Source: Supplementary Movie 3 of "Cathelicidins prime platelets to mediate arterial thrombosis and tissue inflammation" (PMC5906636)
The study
The authors ask what cathelicidins, antimicrobial peptides found in leukocytes (LL-37 in humans, CRAMP in mice), do to platelets, arterial thrombosis and inflammation. They use human samples, isolated blood cells and living mice with or without CRAMP.

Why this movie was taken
It is the control half of a pair; the other movie shows a mouse given CRAMP-deficient bone marrow. Here an irradiated wild-type mouse had received wild-type bone marrow (wt→wt). In the anaesthetised mouse the common carotid artery was exposed, treated on the outside with 10% ferric chloride on filter paper for 4 min, then rinsed. Blood cells were labelled in vivo with the fluorescent dye DiOC6, shown in grey. Single-panel intravital epifluorescence, about 1 image per s for about an hour; the printed clock (h:min:s) runs from 00:00:44 to 01:02:51, but its zero point is not stated. No scale bar is visible in the frames supplied.

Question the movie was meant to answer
How does the DiOC6 signal in the injured artery change in size, brightness and position over about an hour?

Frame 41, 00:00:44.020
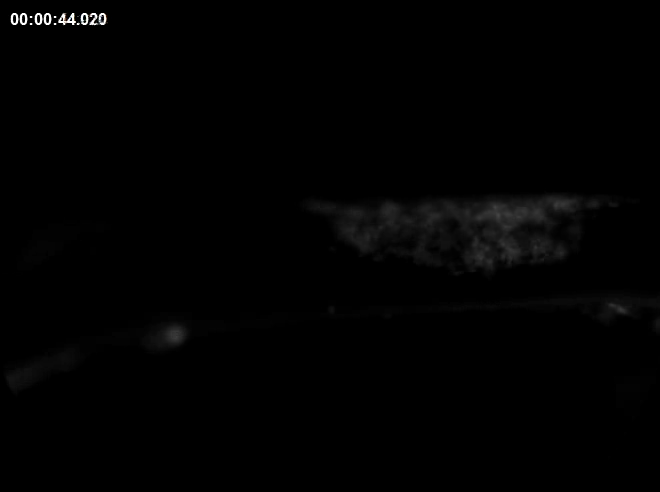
The carotid is a fast-flowing artery whose intact endothelium normally keeps platelets quiet with nitric oxide and prostacyclin. Ferric chloride applied from outside damages the wall. In other carotid studies, platelets then adhere through von Willebrand factor and collagen, activate, release ADP and thromboxane A2, and recruit more platelets while thrombin lays down fibrin; flow shear opposes this growth by stripping off loosely held cells. DiOC6 enters membranes and mitochondria of platelets and leukocytes alike, so it reports where labelled cells collect but cannot tell them apart, and fibrin stays unseen. In this wild-type chimera, marrow-derived leukocytes can supply CRAMP, so the movie gives the control course of thrombus growth, stability and loss.

Labelled cells have already accumulated on the injured segment, probably as a platelet-rich thrombus. The mass has a nearly straight edge, presumably anchored along one wall, and a ragged face probably bulging into the lumen. Its patchy interior suggests clustered aggregates rather than a uniform plug. A dark gap separates it from a faint line that may mark the opposite wall, so the lumen is probably still open, although unlabelled red cells and flow cannot be seen. The signal is still weak.

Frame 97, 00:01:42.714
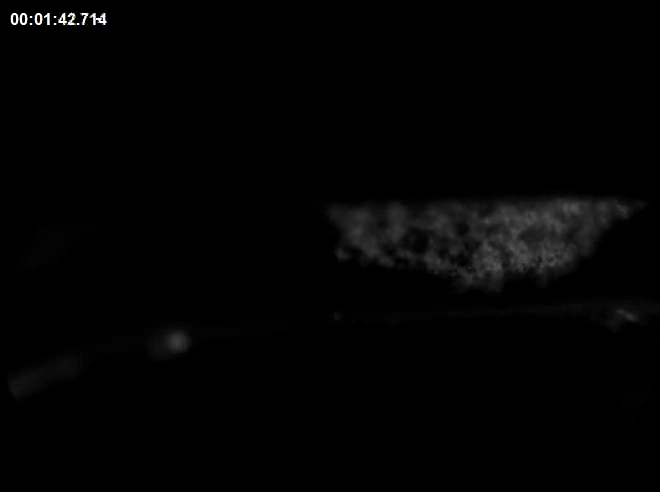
The thrombus is growing faster than flow removes it: over about a minute its ragged face advances toward the opposite wall and the dark gap narrows, even allowing for a small shift of the whole vessel. Activated platelets at the surface are probably capturing passing ones through fibrinogen bridges between αIIbβ3 integrins, with ADP and thromboxane A2 sustaining recruitment.

Growth is uneven. One end fills out gradually from a steep face into a slope along the wall, while the thin wall-hugging tip at the other end fades, through cell loss or a change in focus. The growing end may be the sheltered downstream side, but flow direction is not visible. DiOC6 signal also rises, most where interior gaps fill in, consistent with more or more tightly packed cells, although added dye uptake could contribute. Dark pockets persist at the other end, and recognisable clusters stay in place, so much of the core is holding. I see no large fragment break away.

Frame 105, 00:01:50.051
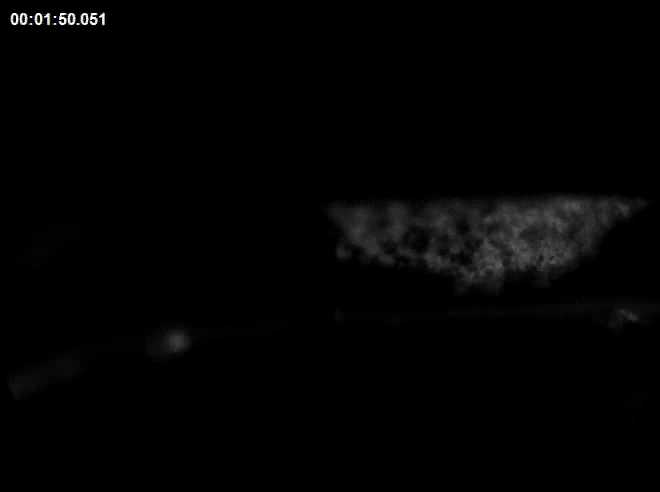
The thrombus keeps growing slowly: over these seven seconds its DiOC6 signal rises about 5% and its area about 3%, the same steady pace as in the images just before. Its ends, the ragged lumen-facing lobes and the main internal clusters keep their places, and the dark gap toward the presumed opposite wall stays about as wide, so most of this gain is in signal rather than new reach. The fine texture looks softer, but this blurring could come from focus, motion or compression, so I would not read it as platelets packing together.

Activated platelets are probably still capturing passing ones, in small numbers at each moment, although dye uptake could contribute. Most resolved clusters resist displacement for several seconds, probably through αIIbβ3–fibrinogen bridges and wall adhesion, perhaps with unseen fibrin. Individual platelets could still be joining and leaving the surface, since such exchange is not resolved here. No visible fragment detaches.

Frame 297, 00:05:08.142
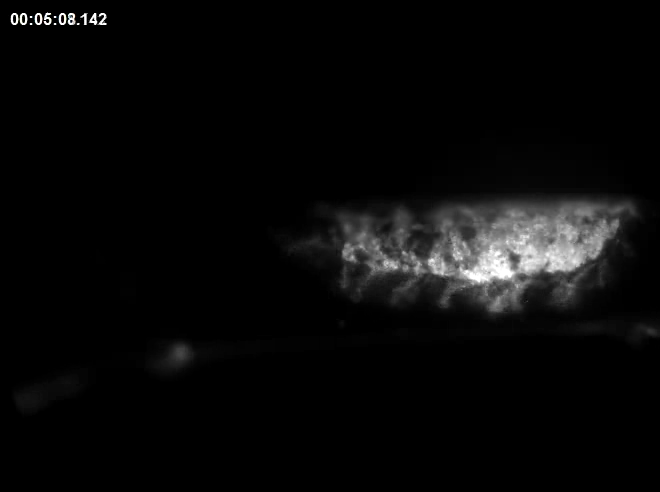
The thrombus is accumulating labelled cells and developing two zones: a dense, wall-side mass and a looser fringe in the lumen. DiOC6 signal climbs throughout, faster after about 4 min, while a spot near the opposite wall barely brightens, so this is local accumulation or dye uptake rather than a general gain in exposure. The main clusters and several pockets persist, suggesting the mass is filling in and thickening around a stable scaffold.

From about 3 min, strands appear beyond the mass, then lengthen and spread along its face. They are probably loosely joined platelet aggregates; in other injury models, a tightly packed core carries a looser shell, but DiOC6 cannot show activation. The strands lean toward the pocketed end, where a faint plume grows, so that end is probably downstream, weakening my earlier guess about the sheltered end.

The opposite wall shifts away, through dilation or tissue movement, so the lumen still looks open. No large detachment is visible.

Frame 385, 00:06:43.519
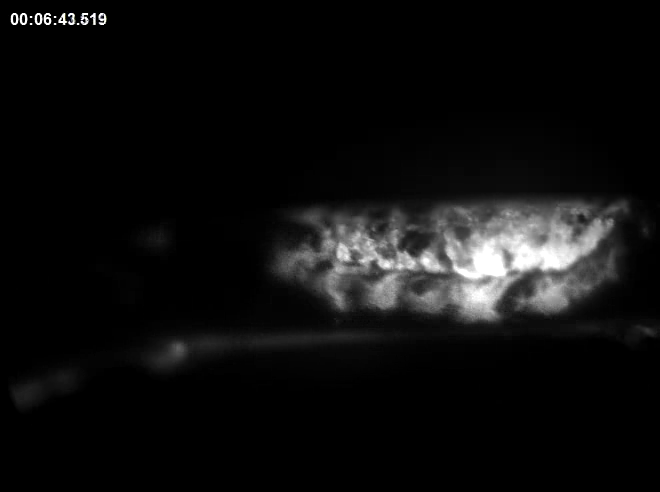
The loose lumen-side fringe is consolidating: its separate strands thicken, join and become a nearly continuous band along the thrombus. Passing platelets are probably joining aggregates already tethered there, helped by ADP and thromboxane A2. The plume at the presumed downstream end also fills in, and from about 6 min a faint, separate patch appears farther along the vessel. That patch could be a second deposit or a lodged fragment, but I see nothing detach to supply it.

The core's main lobe brightens to near saturation, so further accumulation or dye uptake there would be hidden. A dark seam and curved cleft still separate core from fringe, perhaps as flow channels or spaces filled with unlabelled red cells or fibrin.

The fringe fills in more than it advances, and its outer edge now runs close to the faint line. The remaining gap may be wall thickness, so my earlier use of it as evidence of an open lumen was too strong. The line also brightens, possibly through scattered light, focus or adherent cells.

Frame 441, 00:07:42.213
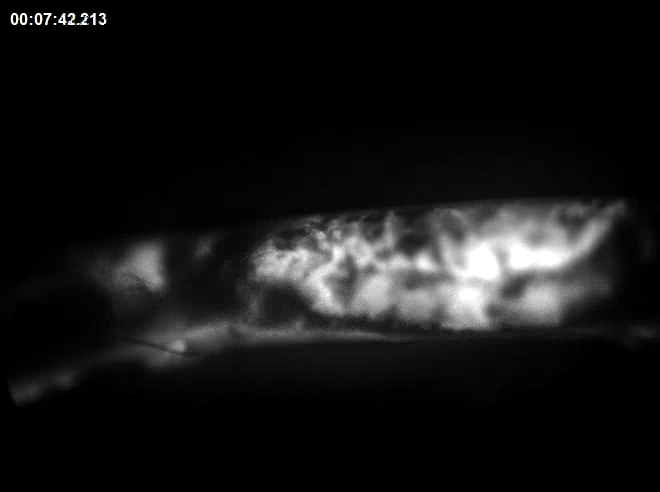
The thrombus is still spreading along the artery, with the clearest growth beyond its presumed downstream end. The focal plane changes between about 06:51 and 07:05, so the sudden blurring of the core and softening of its seam do not show platelets packing together. After that change, over about half a minute, the plume creeps farther along the vessel, and the separate patch brightens and widens into the lumen, with a fainter spot between them. Because the patch stays anchored while enlarging, it is more likely a second adherent deposit than a passing fragment, although a lodged fragment could also recruit platelets. ADP, thromboxane A2 and thrombin washed from the main mass may help prime platelets there.

The main lobes and dark pockets keep their arrangement, so the thrombus remains attached, and no large detachment is visible. A brief brightening near 07:35 affects nearly everything and partly reverses, so it is not a burst of recruitment. The fringe almost reaches the faint line, but DiOC6 cannot show whether blood still flows.

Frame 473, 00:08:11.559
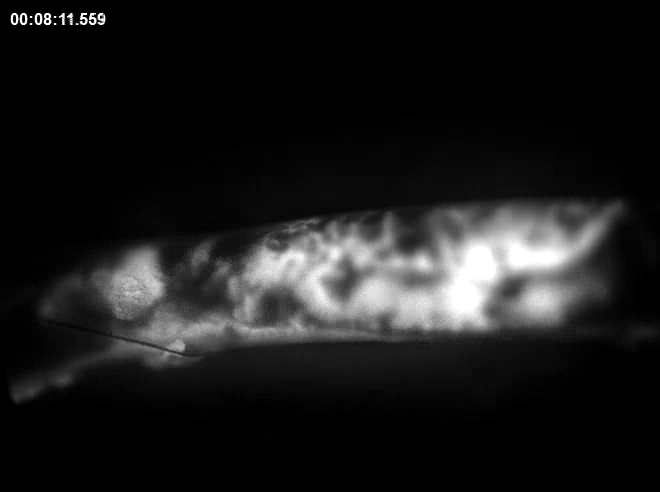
The thrombus keeps extending beyond its presumed downstream end while its core holds. New strands appear between the plume and the separate patch, narrowing the gap, and the plume also extends toward the presumed opposite wall, partly enclosing a dark pocket. The patch itself broadens and brightens, becoming a rounded deposit with a granular surface, and fainter signal now lies farther along the artery. Platelets are probably adhering at several injured sites at once and bridging them into a longer deposit, although fragments shed upstream could also lodge here; none is seen detaching.

Focus sweeps through the vessel, so part of the patch's sharper outline and the fainter signal beyond it may be newly focused rather than newly formed. The patch sharpens as the main mass blurs, suggesting that they lie at different depths. When the core comes into focus near 08:04, its seam and central pocket are still open, confirming that their softening was optical. The passing brightening near 07:49 reverses, so it does not report recruitment.

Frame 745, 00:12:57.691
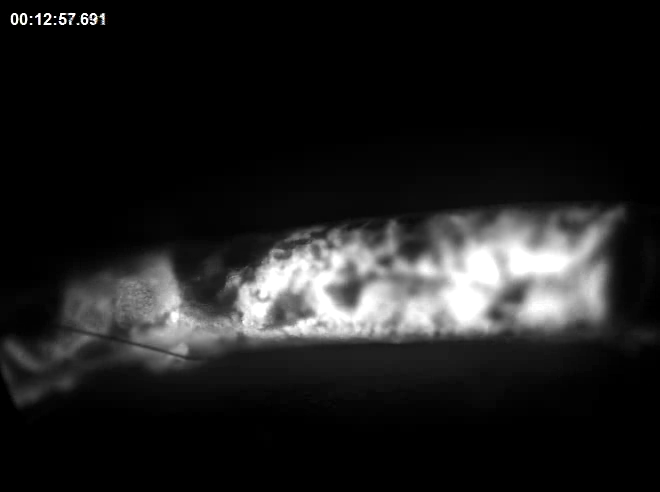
The thrombus has largely stopped lengthening and is instead filling in where it is already attached. DiOC6 signal rises in the main mass, but its downstream front barely advances over nearly five minutes. At the opposite, presumed upstream end, the dim region below the seam fills to a steep edge by about 09:46 and stays filled through focus changes, so labelled cells have probably accumulated there.

The bridge to the separate deposit becomes uneven: its part along the opposite wall stays bright, with a small cluster at the deposit's foot from about 11 min, while the strands nearer the attached wall fade by about 40%. Flow probably stripped weakly held platelets, leaving better-anchored aggregates along the opposite wall, though no fragment is caught leaving. My earlier picture of progressive bridging therefore holds only there. The deposit spreads farther along the artery until about 09:45, then dims, as does the fainter signal beyond it, perhaps from cell loss, bleaching or focus.

The main pockets persist, so the core is not visibly remodelling. Sharper graininess in the plume is mostly focus, not new packing.

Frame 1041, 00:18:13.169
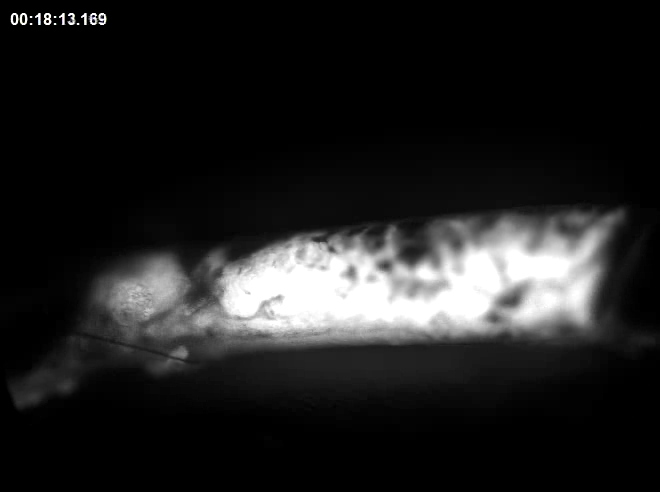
The downstream half of the thrombus is consolidating, whereas earlier it mainly kept its open scaffold. Its two largest pockets shrink progressively from about 14:40; by 18:13 one is nearly gone and the other is a curved slit. Platelets are probably filling these spaces, perhaps with contraction pulling aggregates together, although dye uptake and saturation exaggerate the effect. The upstream pocket and the fringe's gaps persist, so consolidation is local.

The downstream front stays nearly still until about 16:23, then swells into a smoother, rounded head and advances modestly. The upstream edge hollows slightly, but the pocket beside it holds its place, so this is reshaping rather than sliding of the whole thrombus.

Strands near the attached wall re-form in the gap from about 15:30, while the separate deposit loses its far margin between about 13:20 and 14:30 and becomes more compact, probably reflecting recruitment at one place and loss at another. From about 17:21 the band along the opposite wall looks streaked along the artery, perhaps through shear alignment or passing cells, though a focus change could contribute. No large fragment is seen leaving.

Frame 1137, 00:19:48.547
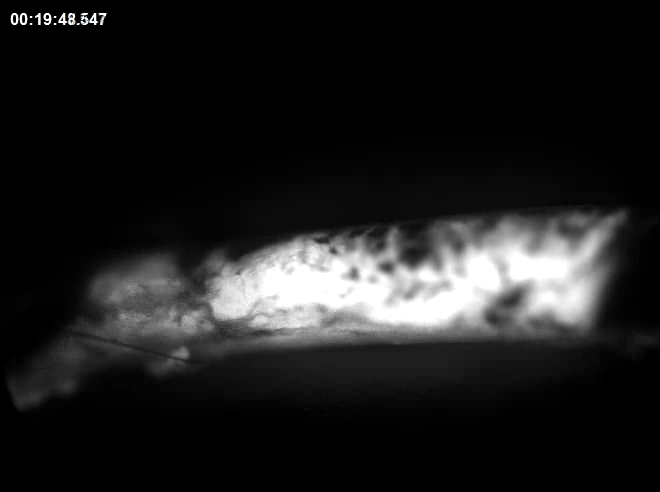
The downstream end of the thrombus is now its most unstable part, reorganising between successive images, and the upstream foot also loses signal. From about 18:42 the saturated head becomes patchier, and by 18:57 winding dark channels divide its margin toward the opposite wall into lobes. The lobes change shape repeatedly, as if blood were working between loosely joined aggregates, pulling some away while others attach. Dark channels could hold unlabelled red cells or fibrin, so they suggest flow without proving it. The front still advances modestly, so recruitment or slumping of the head offsets any loss.

The slit I read as a filling pocket instead runs into this winding channel network, so consolidation there was incomplete or temporary.

The separate deposit dims; its granular cluster shifts, returns, then gives way to streaks by 19:48. That favours rearrangement or loss of weakly held cells, perhaps in slow, swirling flow, although focus contributes. Aggregates gather at its margin along the opposite wall, but I cannot trace them from the head. Upstream, the pocket deepens and a dark hollow grows at the foot beside the opposite wall: signal there falls by about a third by 19:04, then partly returns, while the core barely changes. Blood is probably beginning to undermine that end too.

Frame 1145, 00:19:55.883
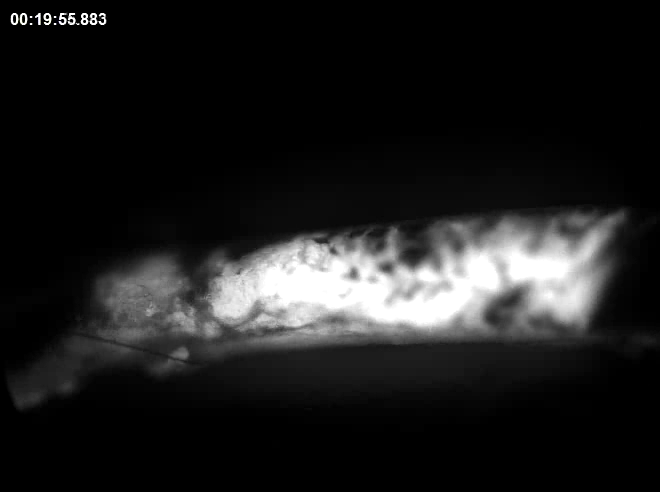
The thrombus's downstream head is still being reworked along its side facing the opposite wall, and the upstream foot continues to thin, while the core's pockets and seam hold through these seven seconds. The faint channel beneath the head becomes a broad, curved groove that outlines a rounded lobe. At the same time, a tongue of labelled cells along the opposite wall extends downstream into what was a dark space. Blood is probably working between weakly joined aggregates, shifting them along the wall while αIIbβ3 bridges keep the head attached. The front itself does not clearly advance, so this looks more like rearrangement than growth. Upstream, the pocket and the hollow at the foot darken by about a tenth, consistent with further local loss.

The separate deposit changes just as fast: its lengthwise streaks give way to diffuse signal with a small granular cluster, and a gap opens between the aggregates at its margin along the opposite wall. Streaks lost this quickly were more likely moving or loosely held cells than a stable, shear-aligned layer, although focus may contribute. No fragment can be followed leaving, and DiOC6 cannot show whether flow remains continuous.

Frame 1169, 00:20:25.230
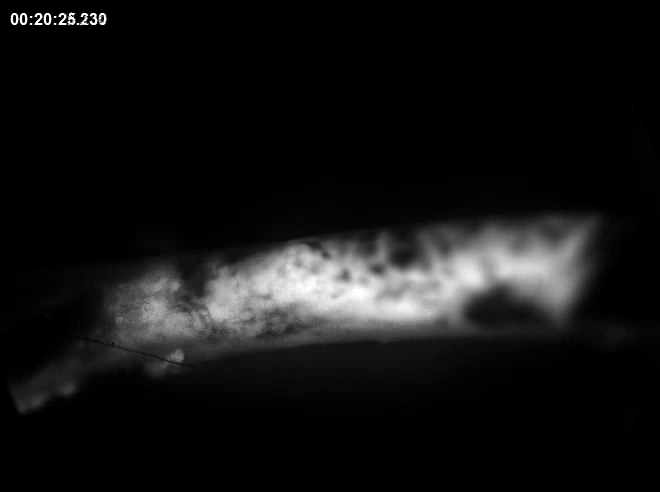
The thrombus has probably lost more labelled cells from its upstream foot beside the opposite wall, where hollowing was already under way. The pocket there roughly doubles in width, taking in the pale bridge and smaller dark space beside it, and a notch is already present by 20:03. It then keeps its shape through 20:25 while the surrounding lobes and the pockets nearer the attached wall stay put. Blur should make a pocket shallower, and the foot loses far more signal than the core, so this favours cells washed out or pushed aside by blood, though no fragment is seen leaving.

The vessel shifts and refocuses abruptly at about 20:03. The thrombus and its surrounding glow dim in that one step, most toward the upstream end, while tissue beyond the downstream end keeps its brightness, so this is mainly an optical change and not mass platelet loss; less saturation also exposes small pits in the core.

Downstream, the head's groove is still clear at 20:17 but breaks into scattered dark flecks by 20:25. The separate deposit turns granular and nearly meets the head across winding dark threads, probably as loose aggregates shift between them, with focus contributing.

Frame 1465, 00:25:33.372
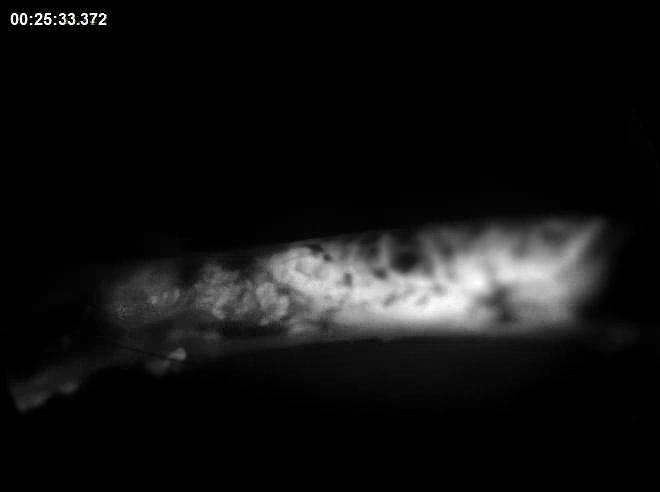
The thrombus is losing its dense downstream head while its upstream core persists. By 22:07 the head's signal has thinned to a smaller lobe, and at 22:59 a sharp oblique border separates the bright core from dimmer, lobed aggregates. These change shape in every view and by 25:33 are separate clumps with dark gaps. Because the core stays bright, this is probably local loss of labelled cells rather than dimming or focus alone. Flow probably strips weakly bridged platelets while others re-lodge against the core, though no fragment is seen leaving.

The separate deposit also fades. A mound at its foot on the opposite wall at 22:07 is gone by 22:59, so it was probably a briefly lodged aggregate. A dark channel along the opposite wall opens, fills and reopens, consistent with shifting clumps.

Upstream, the enlarged pocket largely refills between 21:16 and 23:43, so the earlier loss there was not final, but it reopens in part around 24:49–25:04 before filling again by 25:33. Cells are probably lodging there and being removed in turn. The core's pockets nearer the attached wall hold their places.

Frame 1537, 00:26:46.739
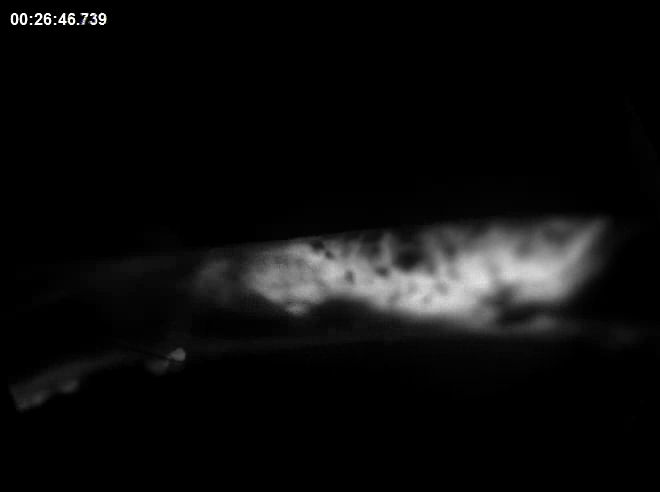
The artery is probably reopening a blood channel between the thrombus and the opposite wall. From about 25:40 a dark gap undercuts the core there; it then widens upstream, and by 26:10 the upstream pocket has merged with a cleft reaching toward the upstream edge, leaving only a thin strip on the opposite wall. The core keeps its place along the straight-edged wall, so it is probably anchored there, perhaps with help from an out-of-plane wall.

The downstream clumps separate by 26:02 and thin to wisps by 26:24. A granular mass fills the same place at 26:32, but by 26:39 it and the separate deposit are nearly gone. Labelled spots beside the artery persist, so this is not general dimming. Renewed flow probably swept weakly bridged platelets away as emboli, though I cannot follow a fragment out.

By 26:46 a rounded lobe extends from the core's tip, probably a flexible aggregate swinging downstream or rapid recruitment; material at this tip is coming and going between successive images. The core's other pockets stay fixed, consistent with stronger bridges or unseen fibrin.

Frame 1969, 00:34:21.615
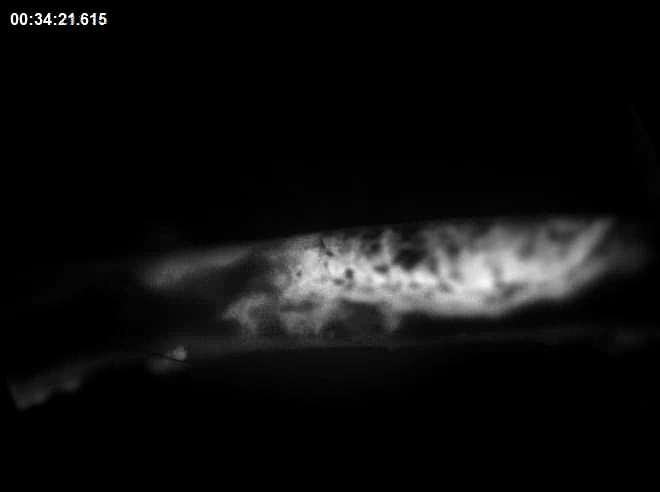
The thrombus goes through a cycle of stripping and regrowth around a persistent core. The terminal lobe fades and returns between successive images several times, most clearly around 27:16–27:45, and is gone by 28:07. Aggregates are probably forming or lodging at the core's tip and being torn off within seconds to tens of seconds. Most of the thin upstream strip has gone too, leaving a continuous dark channel along the opposite wall, while the core lies against the straight-edged wall.

From 29:20 to 31:54 a smoother, more uniform rim of labelled cells fills the notch under the core's tip, extends as a taper, then is trimmed to a rounded face. Newly recruited platelets probably form this rim while flow shaves off loose ones.

By 33:08 irregular aggregates appear in the channel and a band forms downstream along the attached wall. By 34:21 both are larger, and several aggregates nearly bridge the channel. Platelet recruitment, or lodging of fragments, again outpaces loss, perhaps helped by locally slower flow. Refocusing blurs the core at 34:21, but its pockets keep their arrangement, so the scaffold remains attached.

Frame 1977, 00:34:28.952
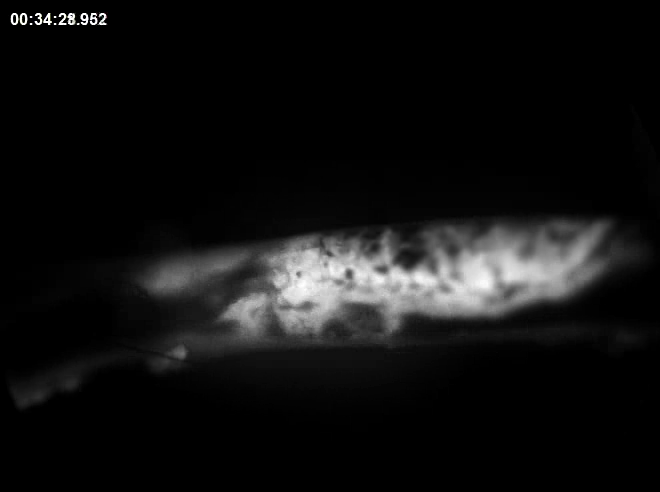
The thrombus is closing in on its remaining channel quickly: within about seven seconds, the aggregates hanging from the downstream part of the core fill in and brighten. The hollow inside the arch-shaped clump largely fills, its tip reaches slightly farther downstream, and the neighbouring aggregate becomes denser around a slit that stays open. The band along the attached wall also thickens into the lumen. The upstream core barely changes in brightness, so this is not a general exposure gain. Passing platelets are probably being captured on activated aggregates through αIIbβ3 bridges, and partial obstruction may slow local flow enough to favour retention. Extra dye uptake seems too slow to explain it, but slight sharpening near the core's tip means focus may contribute.

The clumps keep their shapes and places, as do the core's small pits, so these aggregates are now holding rather than tumbling. Dark gaps remain between them and toward the opposite wall, so complete occlusion is not shown.

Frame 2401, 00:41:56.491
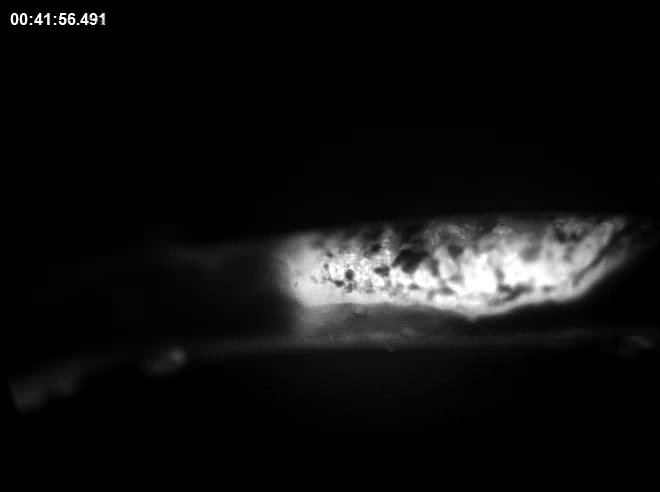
The thrombus nearly fills its remaining channel, holds that filling for several minutes, then loses it and returns to its persistent core. By 35:42 the hanging aggregates merge and reach toward the opposite wall, and by 36:55 they form a dense, fissured plug with a curled front. Recruitment, or lodging of fragments, probably outpaced loss here, although dark gaps remain and occlusion is not shown.

The plug becomes a streaked taper by 38:16 and its downstream head thins slightly, but labelled material also spreads upstream beneath the core, so total signal keeps rising until about 40:14. Loss is then abrupt: the front is an oblique face by 40:43, and the head loses most of its signal within about a minute and a half. By 41:56 the face is blunt, the downstream wall band has almost vanished, and the channel holds only faint signal, perhaps passing cells, a thin residue or scattered light. The core was in similar focus at 35:42, so this is real loss of labelled cells. Flow probably stripped weakly bridged platelets, so the aggregates I described as holding did so for minutes, not lastingly.

The core's pockets keep their arrangement, consistent with stronger bridges or unseen fibrin.

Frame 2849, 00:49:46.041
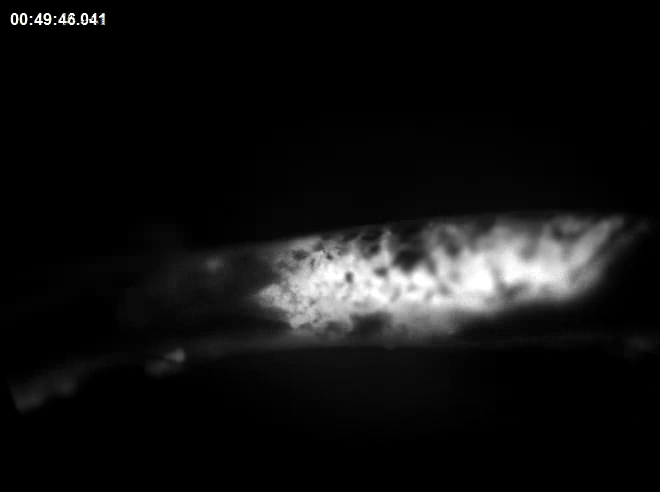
The thrombus passes through another cycle of trimming, rest and rapid regrowth. By 43:17 it has lost the pale rim at its presumed downstream face, and the faint material in the channel fades by 44:30, so that residue was mostly removable. The core then stays compact with a smooth, rounded face until about 47:11, gaining only a small bulge on its lumen side and a wispy tail along the attached wall. Flow shear and recruitment are probably near balance at this surface.

By 48:25 granular aggregates sit in the channel, separated from the core by a dark cleft. By 49:46 the cleft has filled, leaving a pitted, pointed head that nearly reaches the opposite wall, and a looser fringe partly fills the channel upstream. Platelets or lodged fragments probably collect in the slower flow beyond the core and become bridged to it. Dark gaps remain, so occlusion is not shown.

Focus now favours the head and blurs the core, whose pockets keep their arrangement.

